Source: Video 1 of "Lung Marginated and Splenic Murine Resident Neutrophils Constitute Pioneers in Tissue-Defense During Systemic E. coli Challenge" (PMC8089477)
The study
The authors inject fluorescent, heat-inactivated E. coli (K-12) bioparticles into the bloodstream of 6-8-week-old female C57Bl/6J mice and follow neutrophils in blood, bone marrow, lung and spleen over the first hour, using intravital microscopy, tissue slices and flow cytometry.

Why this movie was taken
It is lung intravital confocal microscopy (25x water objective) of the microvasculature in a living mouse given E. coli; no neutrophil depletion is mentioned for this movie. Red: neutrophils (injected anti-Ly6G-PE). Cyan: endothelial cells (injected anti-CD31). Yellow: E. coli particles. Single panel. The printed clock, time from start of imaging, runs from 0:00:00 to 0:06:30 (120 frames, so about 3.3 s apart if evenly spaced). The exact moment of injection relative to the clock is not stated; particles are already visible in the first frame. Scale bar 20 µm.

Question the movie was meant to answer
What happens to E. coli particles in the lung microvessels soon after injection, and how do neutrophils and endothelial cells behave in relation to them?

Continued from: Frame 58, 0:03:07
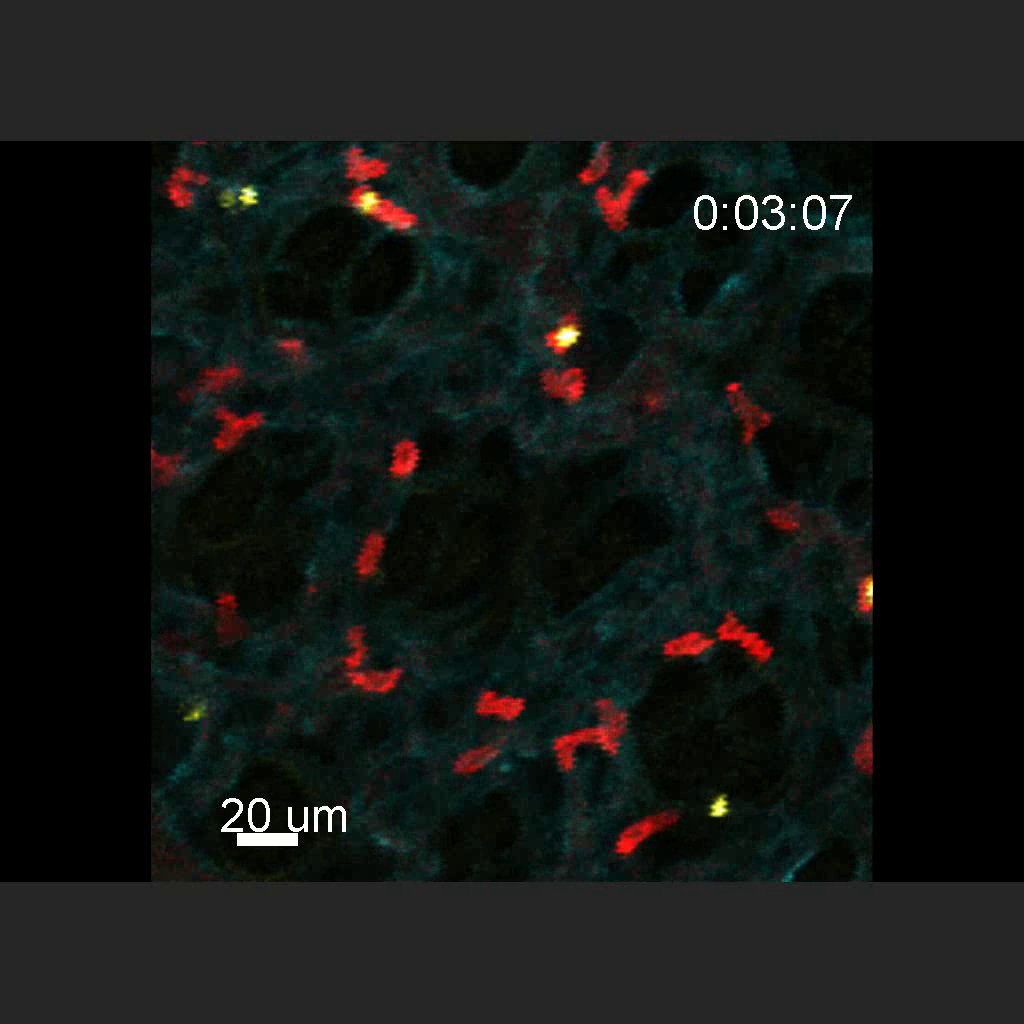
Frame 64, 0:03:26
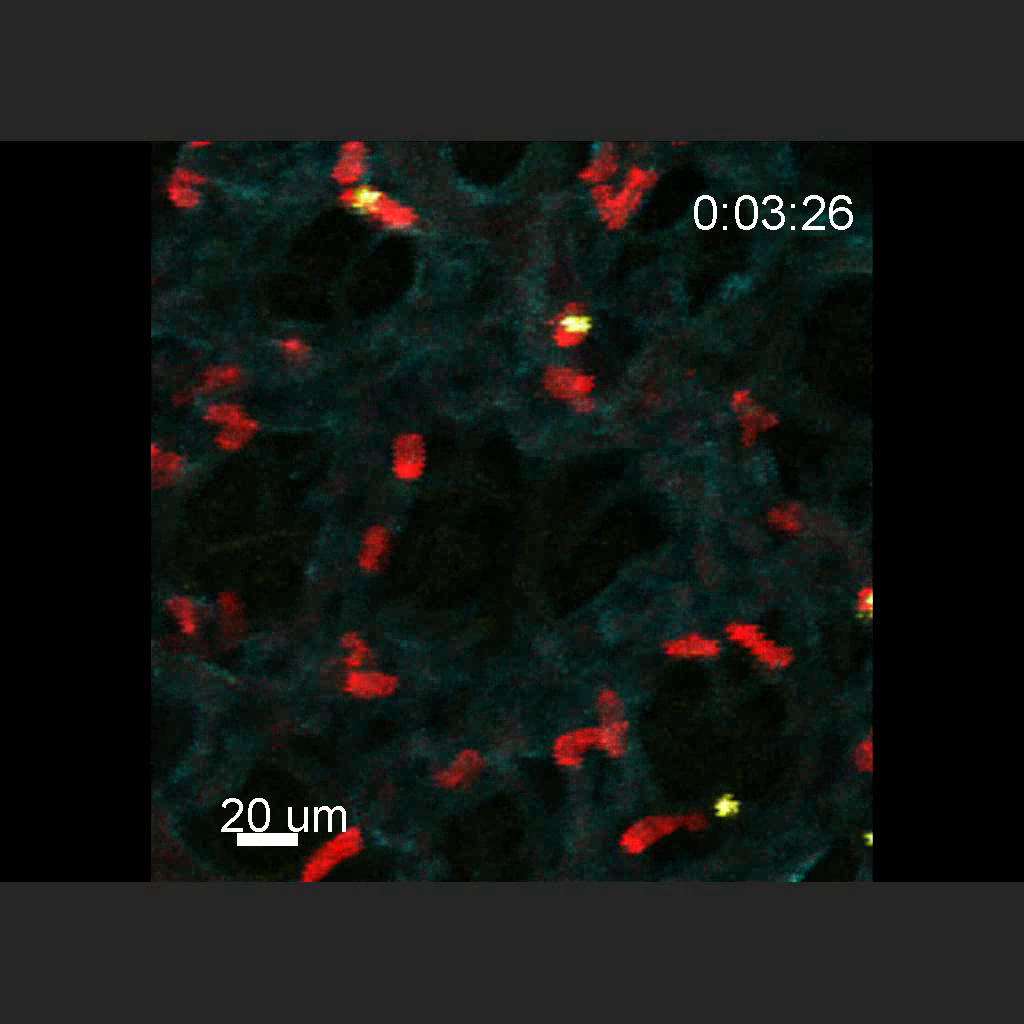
A neutrophil that had been held up in the lower capillaries reshapes, then is swept away. One of the two lower cells I read as possibly crawling turns from a flat to an upright shape by 0:03:17. At 0:03:20 one rod lies beside its old neighbour and another farther along, probably the same cell caught twice in one scan, and by 0:03:23 a rod sits roughly 65 µm from where the cell had been. Its slow phase was therefore more likely gradual squeezing through a constriction before release into flow.

By contrast, the bottom neutrophil sends a thinner, dimmer front about 8 µm toward the neutrophil-free particle while its rear barely moves. Only a few micrometres remain, strengthening the case for active protrusion.

The central neutrophil and its particle shift together by several micrometres, supporting attachment, but the particle now lies nearer the cell's edge, weakening the case for engulfment. The upper neutrophil and its particle slow, moving only about 2 µm, and the marginal cell keeps its particle. A string of particles at 0:03:13 vanishes by 0:03:17, and the upper-corner cluster leaves after about 20 seconds.

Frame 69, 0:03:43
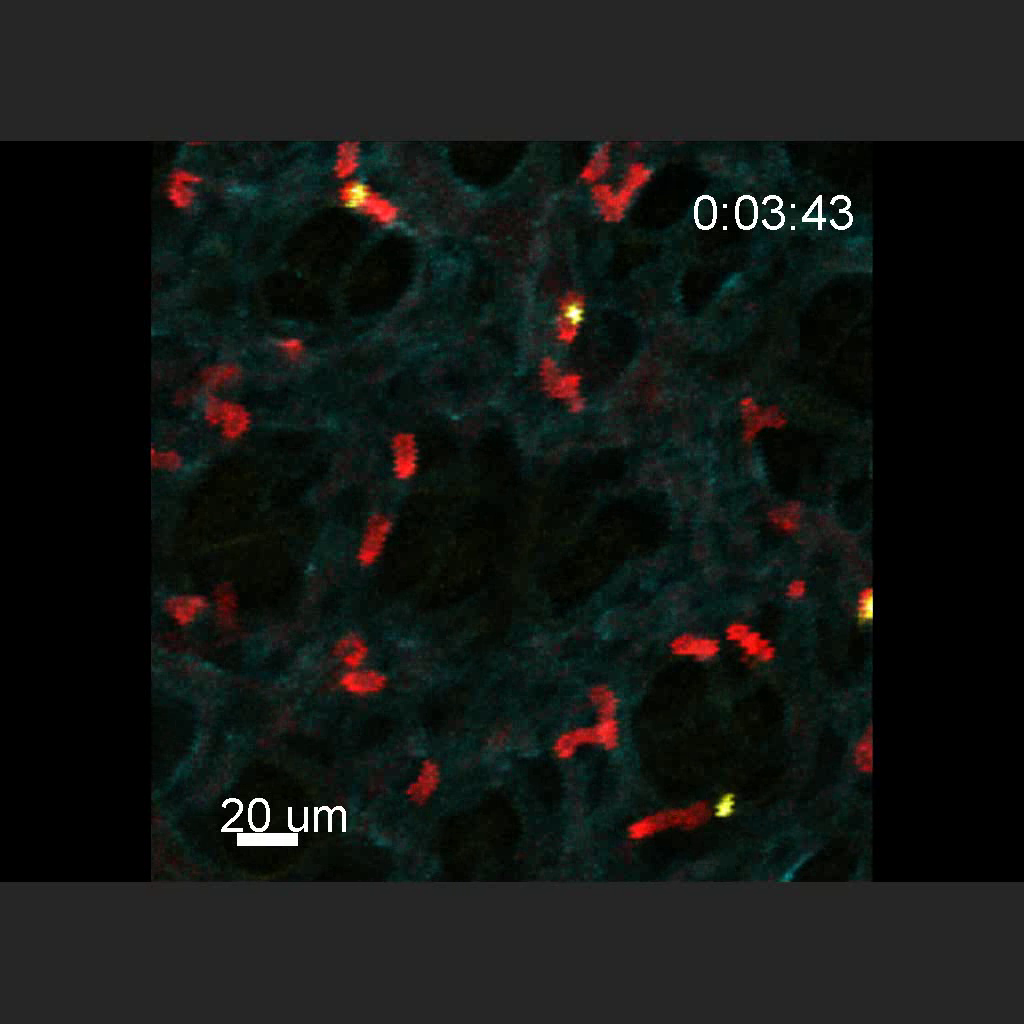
Capillary geometry seems to be pacing one neutrophil while another closes on trapped bacteria. The cell swept off earlier has left the field by 0:03:30. Its former neighbour advances about 12 µm, turning from crosswise to upright by 0:03:36, then stalls. Its predecessor turned similarly before release, so both are probably squeezing through the same capillary bend.

The bottom neutrophil's front, now 1–2 µm from the neutrophil-free particle, gains Ly6G signal as the rear thins and edges forward. Cell body is probably moving into the protrusion, favouring active advance, though contact remains unresolved.

The upper neutrophil draws its rear in by about 5 µm while its particle moves only 2 µm, as if completing a crawling cycle: over two minutes cell and particle have travelled roughly 20 µm together along the air-space rim. The central one again shows Ly6G signal above and below its particle, so its recent shift toward the edge was not a lasting release, and the two shift another 3 µm together; internalization remains unproven. The marginal cell keeps its particle too.

Only one loose particle newly appears, lasting a single frame at 0:03:33. Circulating particles may be thinning out, but 17 seconds is too short to establish a trend.

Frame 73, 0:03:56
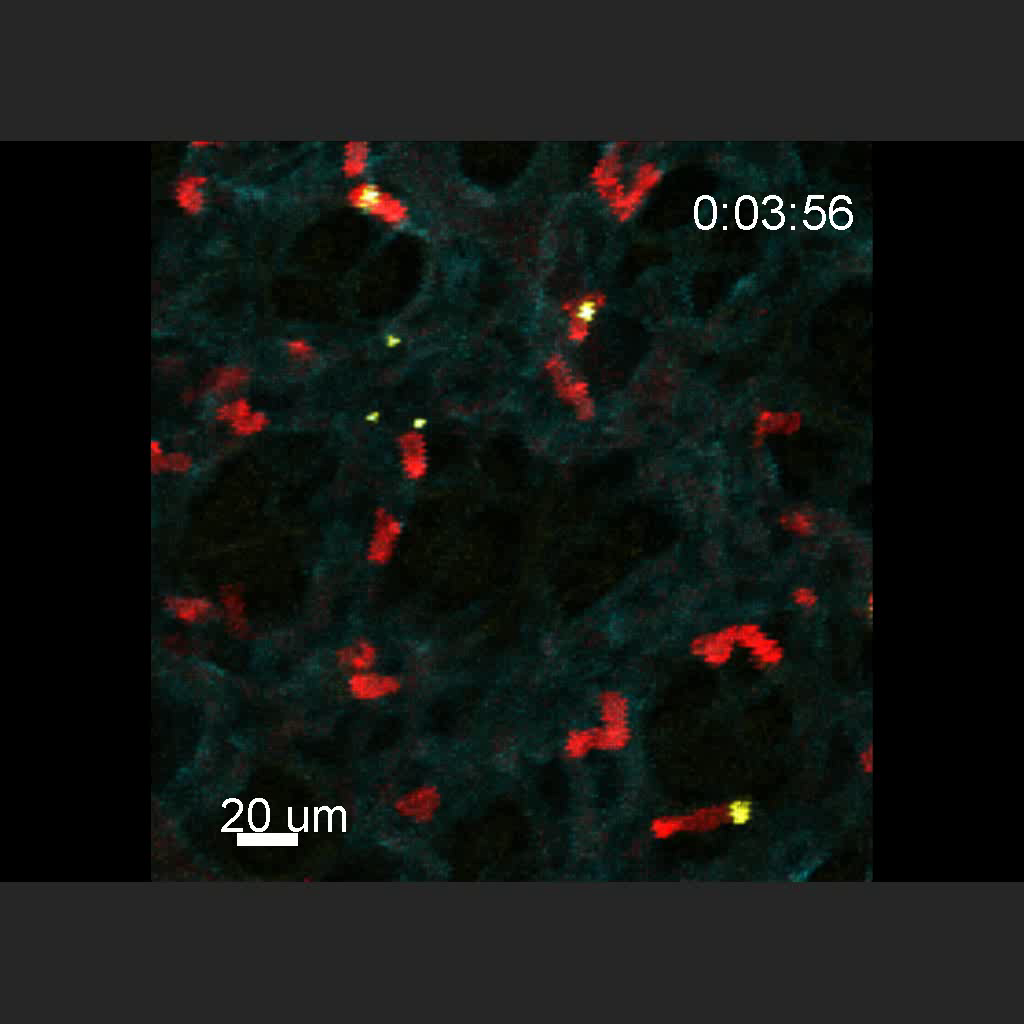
The bottom neutrophil has reached the trapped bacteria. Its front meets the long-held neutrophil-free particle by about 0:03:46 and remains there at 0:03:56, while its rear moves roughly 5 µm forward relative to the tissue. Protrusion, contact, then rear retraction fit active crawling, although the vessel may channel it. Capture or uptake is not yet shown.

Neutrophils also meet without visible bacteria: above the lower air space, one bends and extends across a gap of a few micrometres, joining its neighbour's outline by 0:03:53. Crowding in one capillary could explain this as well as signalling between them.

The lower cell stalled at the presumed bend advances another 6–8 µm, mostly in the last step, and broadens, consistent with intermittent squeezing.

The upper and central neutrophils keep their particles. The marginal one's is nearly out of view because the tissue shifted, so its loss is not release. Three small loose particles appear at 0:03:56, showing that delivery continues despite the earlier lull.

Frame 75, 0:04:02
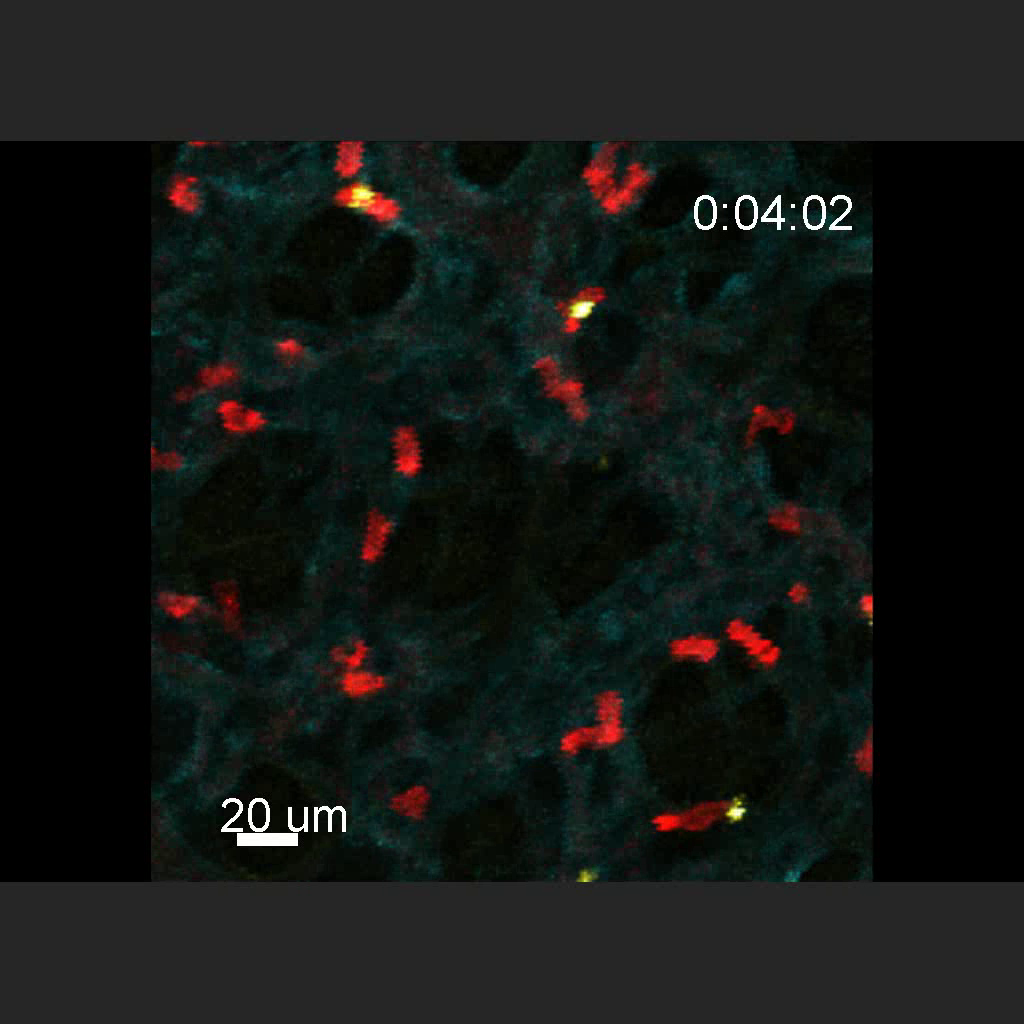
Contact between the two neutrophils above the lower air space proves brief. The bridge between them thins at 0:03:59, and by 0:04:02 a gap of about 4 µm separates them. The cell on the side nearer the centre of the field shifts roughly 5 µm away relative to the tissue, while its neighbour stays nearly in place. Neither carries visible bacteria, so this looks more like a passing encounter in a shared capillary than the start of a cluster, though signalling cannot be excluded.

The bottom neutrophil remains at its bacteria, and its front now slightly overlaps them, consistent with attachment or early engulfment; a small focus change could look the same. The central and upper neutrophils also keep their particles. The marginal cell and a sliver of its particle return to view as the tissue shifts, supporting the reading that the particle was not released.

The three loose particles vanish within one frame, whereas a cluster newly appears at the lower edge. The lower cell at the presumed bend has stalled again.

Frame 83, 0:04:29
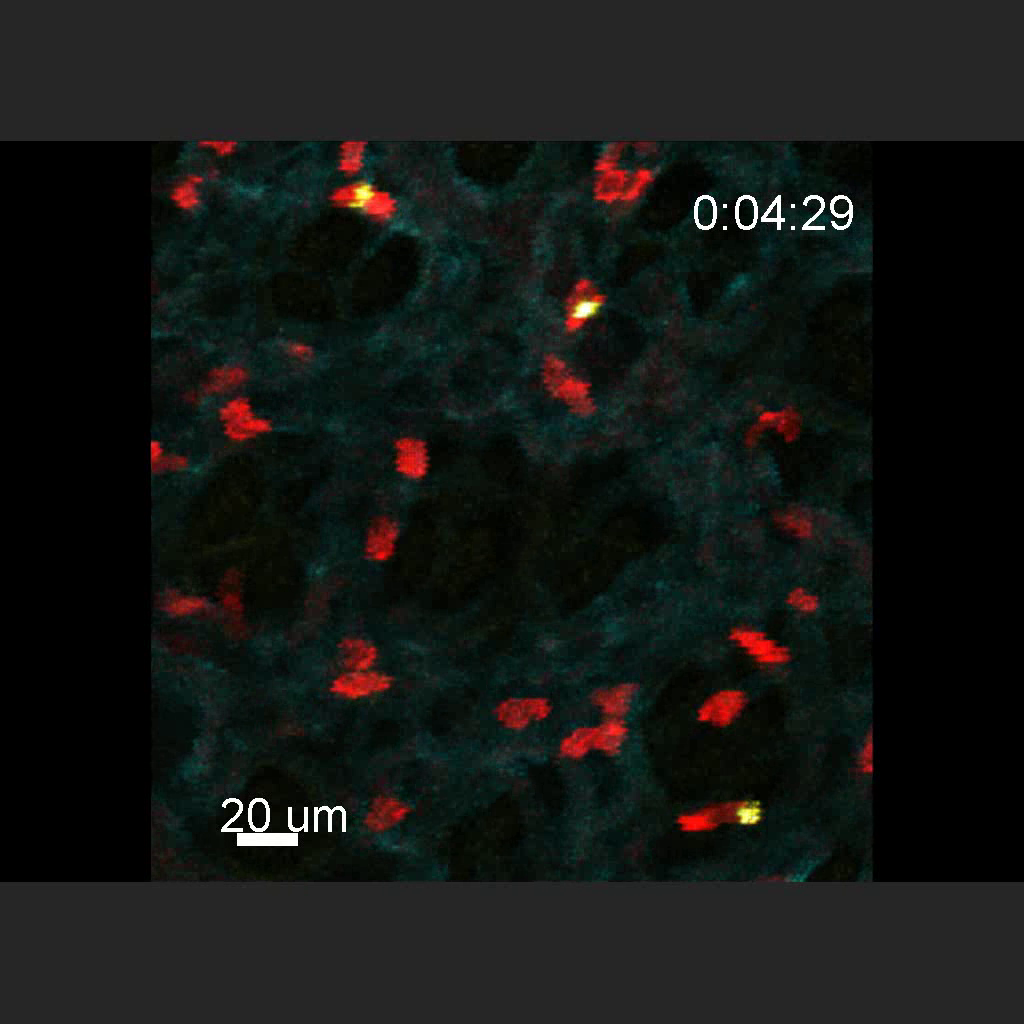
A neutrophil held up above the lower air space rotates, stretches, then slips onward, another case of slow reshaping followed by rapid passage. The cell that recently left its neighbour turns from crosswise at 0:04:06 to an upright rod by 0:04:19, advancing about 8 µm. By 0:04:25 it lies roughly 12 µm farther on and is compact again, staying there at 0:04:29. Flow probably pushed it through a narrow capillary turn. It now overlies the air space, most likely in a capillary of the alveolar wall; entry into the air space is not shown. The lower cell at the presumed bend creeps about 10 µm onward, so it had not stopped for good.

Blood flow also brings a neutrophil beside the bent Ly6G profile near that air space by 0:04:25, where it stays without visible bacteria.

The bottom neutrophil draws its rear up by about 7 µm and its bacteria move about 3 µm ahead with it. They were lodged here and are now being pushed or carried, which supports active movement and engagement by the cell. The upper and central cells keep their particles, while the lower-edge cluster is gone by 0:04:06 and no other loose particle appears, a lull in delivery. Internalization remains unproven.

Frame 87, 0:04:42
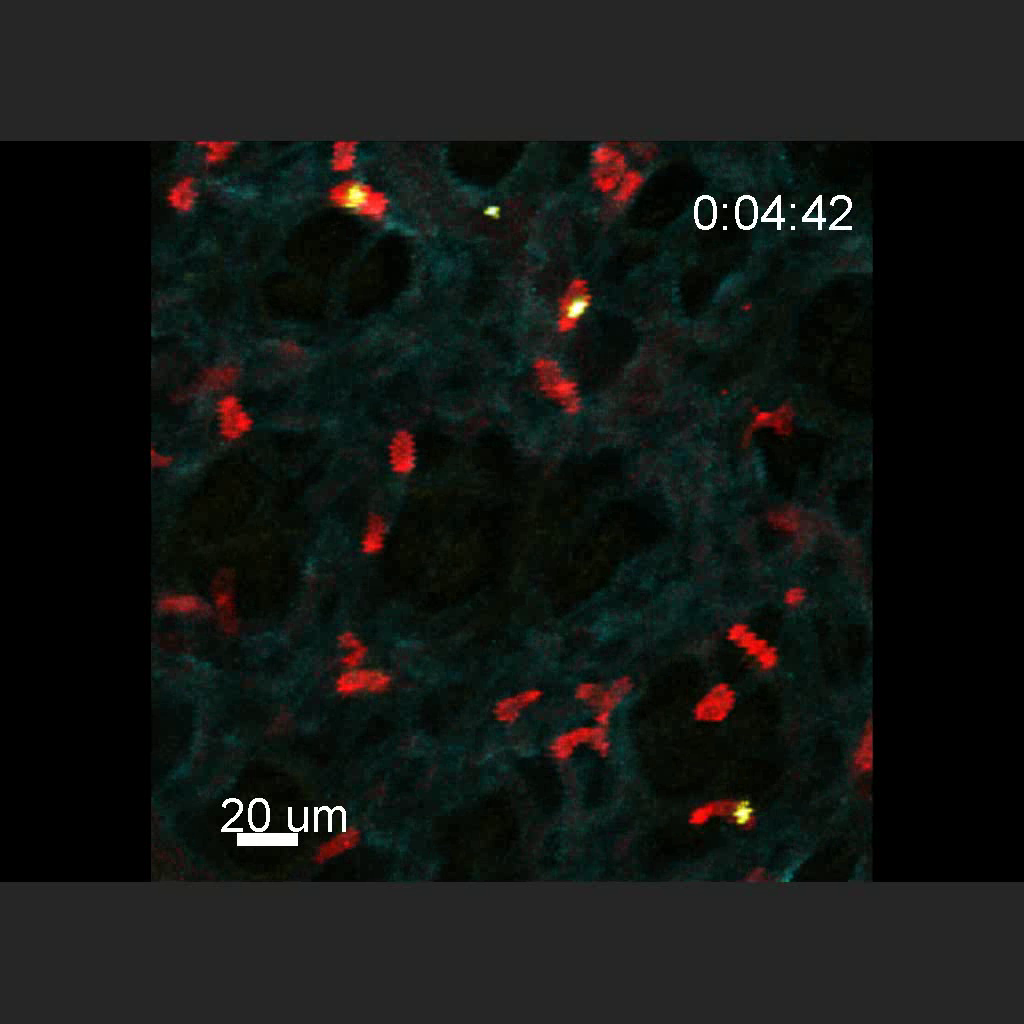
The bottom neutrophil keeps drawing its body up to its bacteria. Its rear advances about 6 µm relative to the tissue while the particle now hardly moves, and by 0:04:42 a little Ly6G signal shows on the particle's far side. The front may be starting to wrap around it, though a cell edge above or below would look the same.

Elsewhere, the lower neutrophil that had been creeping through the presumed bend is probably released from one capillary segment and caught in the next. It barely moves until 0:04:32, then by 0:04:35 a rod lies about 14 µm away and stays there, too fast for crawling. It lands on the path its swept-off predecessor took, so both cells seem to have followed the same vessel, one in a single rush and this one in steps.

Two lower neutrophils become thinner and more angular, joined by a narrow neck, and a nearby cell grows slender toward them. With no visible bacteria, this could be active reshaping, capillary confinement or a slight focus change.

The upper and central cells retain their particles. The cell above the lower air space has stalled again, and only one loose particle newly appears, at 0:04:42.

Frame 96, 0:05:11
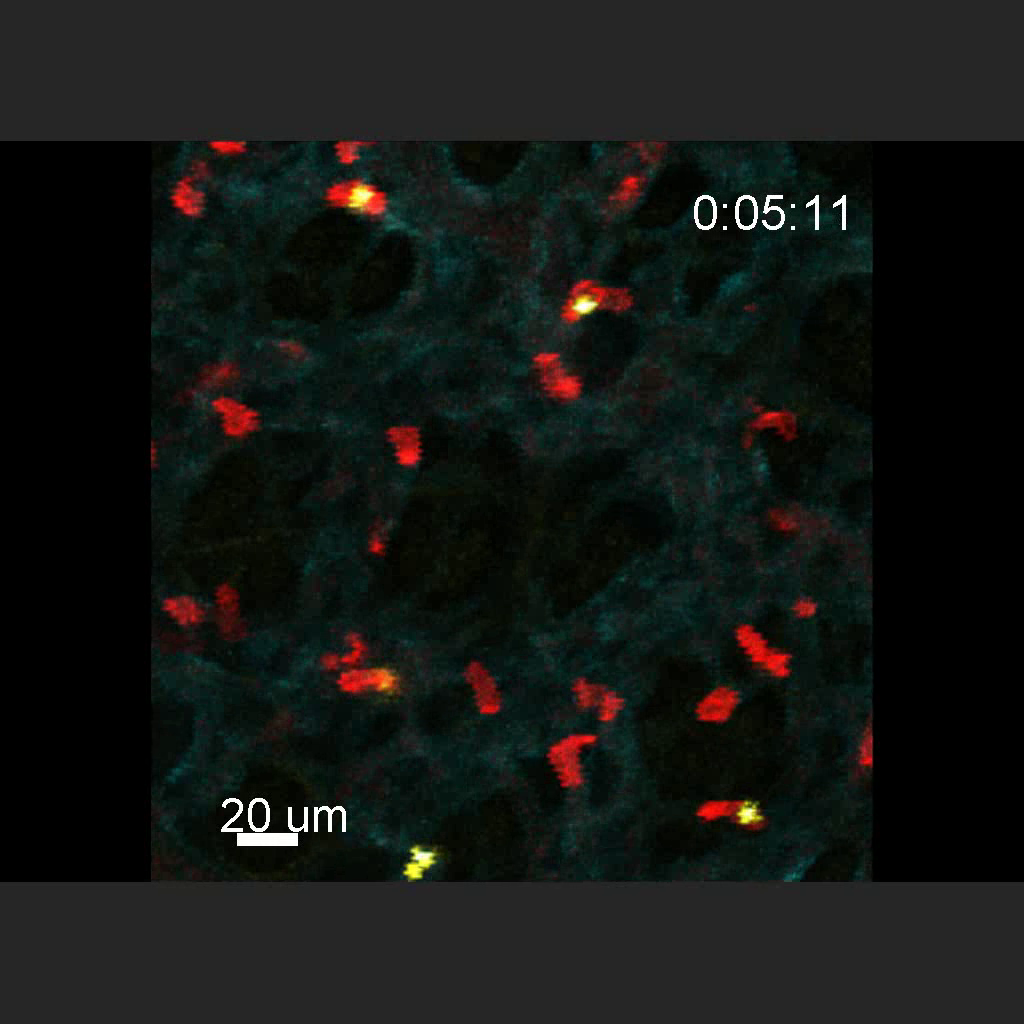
Bacteria come into view at one end of a stationary neutrophil in the lower capillaries. E. coli signal there is barely detectable around 0:04:55–0:05:01, then strengthens through 0:05:11. This differs from the abrupt arrivals by flow and suggests material sliding in along the cell or moving into focus; capture and uptake are unproven.

The central neutrophil keeps its particle and is joined by an arm of Ly6G signal roughly 10 µm long. The arm appears within a single three-second step, by 0:05:01, is dimmer than the cell, and comes as other Ly6G profiles pass nearby. That is too fast for a protrusion, so a newly lodged neutrophil carried in by flow is more likely.

Contacts among the lower neutrophils come apart: the neck thins and breaks, one cell bends into a hook, and the slender neighbour turns upright about 12 µm away, arguing against stable clustering. Beside the central air space, a neutrophil dwindles while the one above it persists, probably moving deeper.

A cluster about 10 µm across appears at the lower edge by 0:05:05 and remains at 0:05:11 without a labelled neutrophil. The upper and bottom cells retain theirs, though the bottom cell's rear has nearly stopped advancing.

